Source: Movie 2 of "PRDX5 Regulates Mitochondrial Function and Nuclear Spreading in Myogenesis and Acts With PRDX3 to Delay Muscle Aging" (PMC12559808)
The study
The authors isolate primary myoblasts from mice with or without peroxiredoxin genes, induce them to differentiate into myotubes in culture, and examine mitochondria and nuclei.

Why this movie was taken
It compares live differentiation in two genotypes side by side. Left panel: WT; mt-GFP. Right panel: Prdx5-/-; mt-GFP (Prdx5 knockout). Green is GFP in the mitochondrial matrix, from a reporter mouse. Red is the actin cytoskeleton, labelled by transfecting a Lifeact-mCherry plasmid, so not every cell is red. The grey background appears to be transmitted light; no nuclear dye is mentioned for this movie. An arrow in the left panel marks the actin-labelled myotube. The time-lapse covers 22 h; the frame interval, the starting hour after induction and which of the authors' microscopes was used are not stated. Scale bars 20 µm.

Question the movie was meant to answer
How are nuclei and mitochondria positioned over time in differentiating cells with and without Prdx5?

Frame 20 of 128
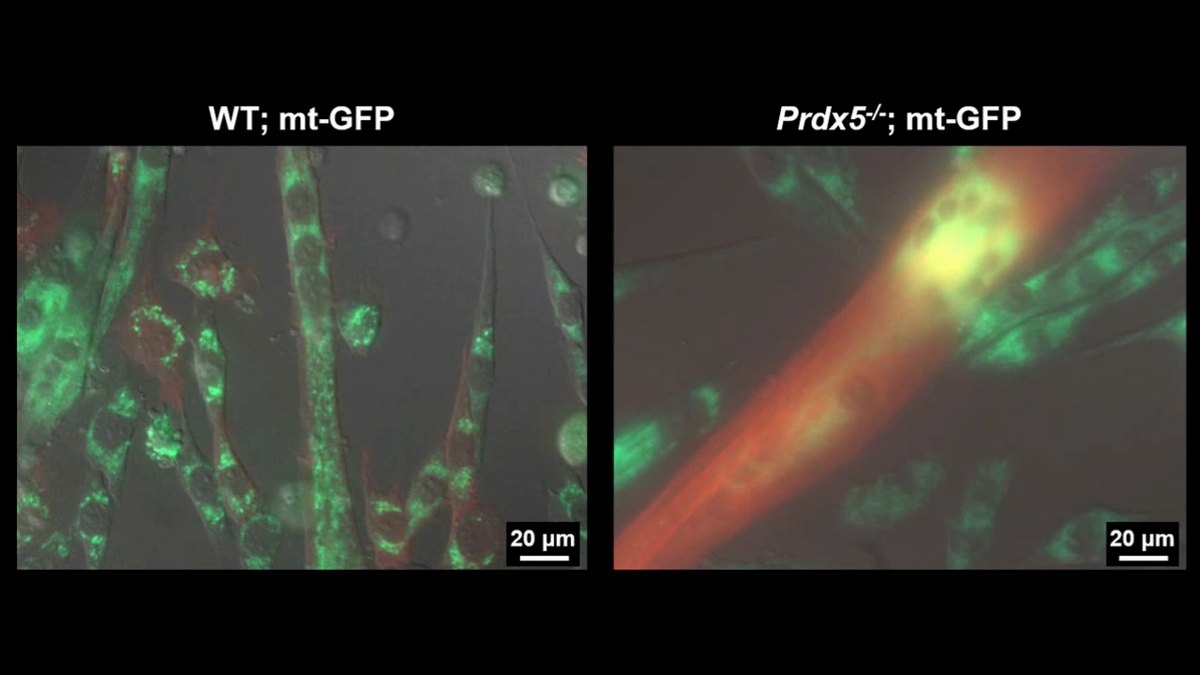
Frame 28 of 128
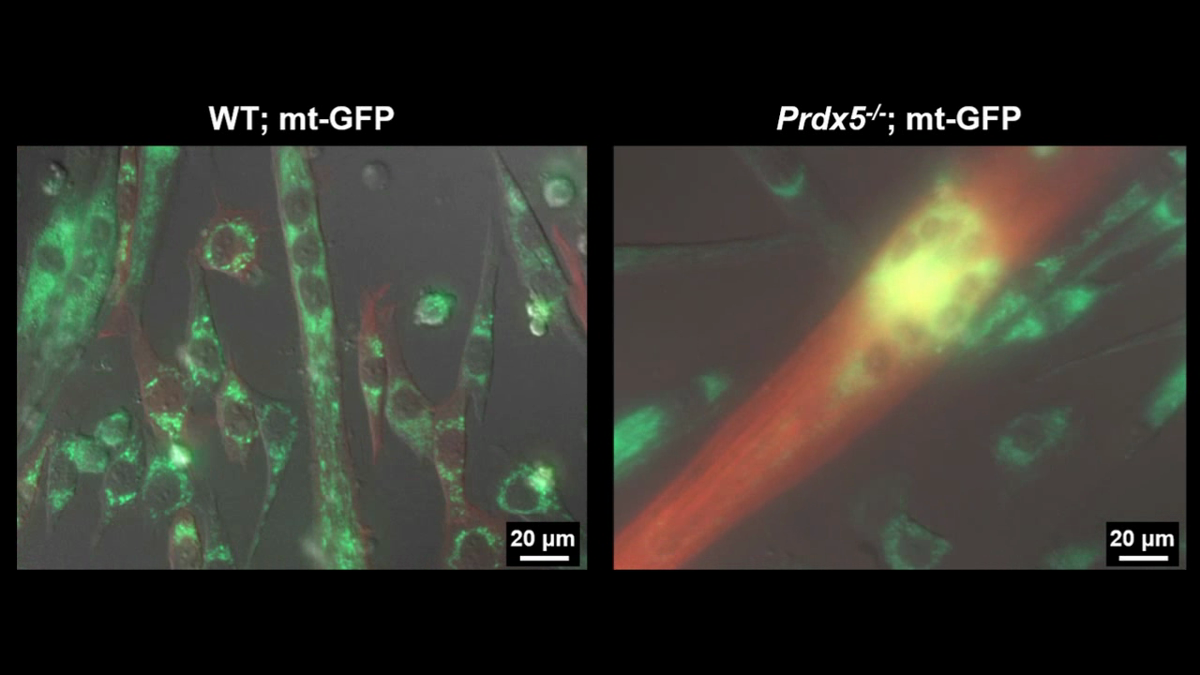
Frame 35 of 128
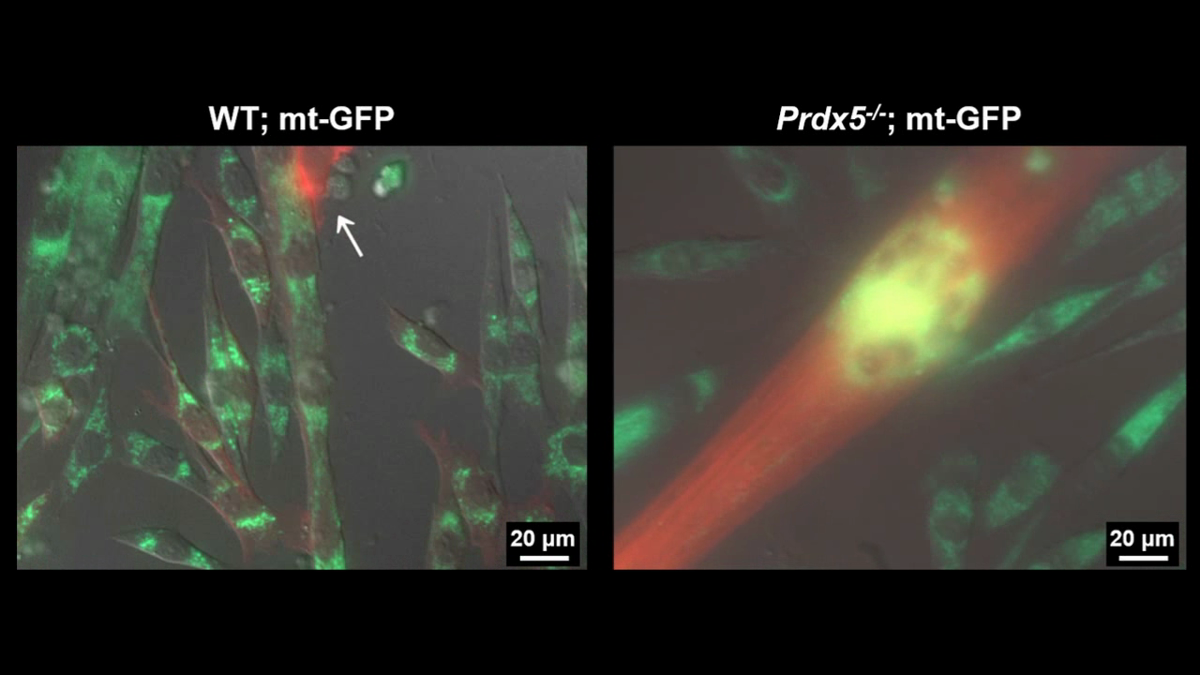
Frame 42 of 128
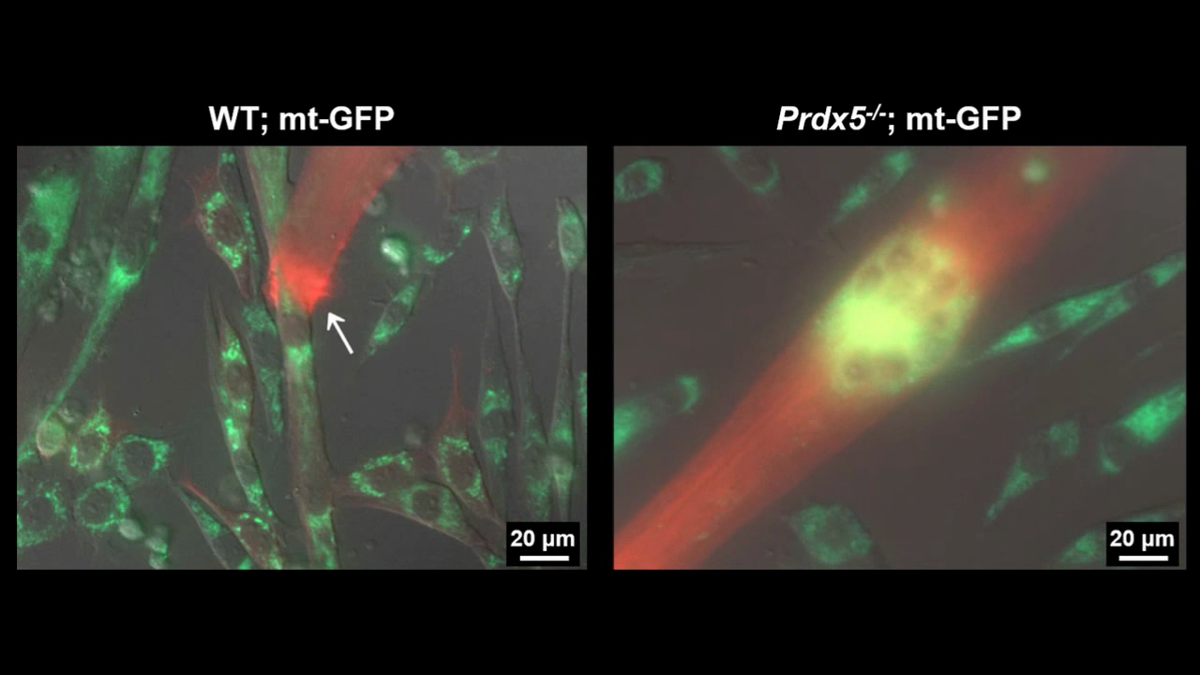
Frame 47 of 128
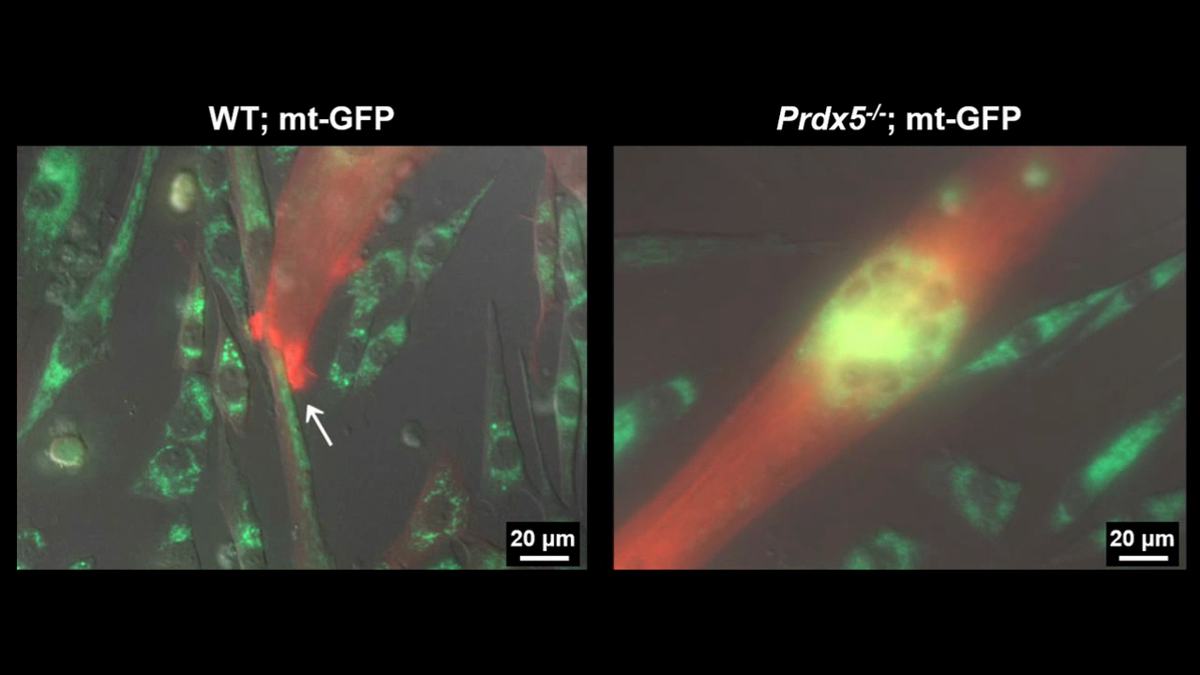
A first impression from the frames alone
Knockout nuclei form a lasting ring around a mitochondria-dense core and move both ways along the tube as one unit. Seen: at least five dark ovals stay ringed around a GFP-dense centre for most of the movie. The group first moves down the shaft, then back up, without opening. Known: myotube nuclei normally gather first and are then spread by microtubule motors. Inference: the nuclei may face a shared cytoplasmic microtubule-organizing region, with inward transport dominating. This would mean spreading or cluster release is impaired rather than mobility. It is one thick, blurred tube, so genotype cannot be assigned as the cause.

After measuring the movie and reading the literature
Nuclei join a lasting ring in knockout tube
In one muscle tube lacking Prdx5, roughly ten nuclei stay packed around a mitochondria-rich patch for most of a 22-hour movie while the group shifts down and partly back up the tube, and about four further nuclei travel towards it and appear to join; why this happens was not tested.

The decisive tests are missing: no matched set of tubes, no z-stack, no organiser marker. What follows is one knockout tube; cause and mechanism are untested.

Young muscle tubes normally gather nuclei after fusion and then spread them. The source paper says loss of PRDX5 impairs the spreading. The first reader noticed that the gathered nuclei in the knockout tube form a lasting ring around a mitochondria-dense centre and move as a unit.

The ring is real. From about frame 16 on, roughly 7-10 dark ovals surround the GFP mass at a median 16-17 um, with no blob within 5 um of its centre at frames 20-80. GFP is clipped in the core, but the unclipped channels show no oval there at frames 24-64. The cluster moves about 70 um down, inflated at first because it is entering view, then 31 um back. Shaft texture moves the same way by up to about half as much at frames 34-84, so flow may contribute.

Two corrections. The group is not closed: one nucleus joins at about frames 20-34, and three more come up the shaft from about frame 70. Two of those were measured, closing from 63 to 27 um and from 80 to 24 um; their final merging is judged by eye. I saw none leave. And the centre fills: a rim nucleus slides to about 3 um from the middle by frame 98.

Some evidence runs the other way. Detected blob counts do not rise for good (medians 12, 13, 11). Some nuclei of the fused cell first move away and out of view, and GFP-bright spots of unknown nature move up from the cluster.

The one wild-type tube changes from a cluster to a row between frames 73 and 104, but width and sampling are unmatched, 17% of WT tubes cluster, and more than half of knockout tubes do not meet the clustering criterion. Gathering without spreading fits this tube, as an inference.

A shared central microtubule organiser is not supported. In Movie 3's single knockout cell the space between nuclei is enriched in mitochondria; Map7 is only slightly higher there and no aster is seen. That is weak evidence, one plane of one cell.

The paper counts clustering and illustrates it (Figs 3, 5) but, in what I read, not ring layout, travel or late joining. Failed spreading with clustering is known for Nesprin-1/Akap450 loss. This is a new detail of a known defect, of modest interest.

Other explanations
1. Passive packing: nuclei pressed to the surface of a bulge by a bulky core look like a ring in projection. For: nuclei hug the outline; one later overlaps the centre; Movie 3's ring is irregular. Against: does not explain inward travel of nuclei over 40-60 um. As cause of the ring shape about 0.6; compatible with the best explanation. Untested without z-stacks.
2. Flow or tube contraction carries cluster and incoming nuclei. For: shaft texture moves the same way at frames 34-84, up to about half as far. Against: the cluster moves further, and nuclei catch up with it. Main cause about 0.2; contributor about 0.5.
3. Shared central microtubule organiser with dominant inward transport (first reader): about 0.12; no aster in Movie 3, Map7 only slightly higher inside.
4. Stage or width: a thick tube spreads later, or WT tubes also form lasting rings. About 0.35; cannot be excluded with one tube per genotype.
5. Artefact (clipped GFP, defocus, drift): about 0.05 for the ring and its movement; the emptiness of the core in depth, and the late nuclear counts, are less secure.

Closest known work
Nearest opened: PMC12559808 (source, opened): same clustering with mitochondria in Prdx5-/- tubes, endpoint counts only. Left as new: the time course in one tube, i.e. ring-like layout, two-way shift and late joining.
PMC5640514 (opened, passages): Nesprin-1 or Akap450 loss, and simulations without nuclear-envelope microtubule nucleation or Kif5b, leave nuclei clustered. Same class of failed spreading; different genes, and no mitochondrial core or moving cluster in the passages read.
Not opened, search openings only: PMC8500715 (MACF1, myonuclei and mitochondria), PMC5496623 (nesprin 1-alpha-2), PMC8523159, PMC7349303 and PMC7725499 (nuclear envelope as microtubule organiser in muscle), so they were not tested for rings. Papers on dynein-driven centration were searched for and not returned, so an earlier description there cannot be excluded.

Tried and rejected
Whole-field registration for drift: returned exactly zero because borders and compression blocks lock it; a second window gave errors near 1; both discarded. Neighbour-cell tip as a drift reference: rejected, it extends and moves about 60 px during the return. Blob counts as exact nuclear numbers: rejected. Tube-width profiles: unstable at frame edges. WT/KO speed or timing comparison: rejected, the panels have different numbers of distinct images, so I also withdraw my earlier wording that knockout nuclei join hours after WT nuclei have spread. GFP clipping as cause of the empty core: not supported at frames 24-64. WT ring in Movie 1: not seen.

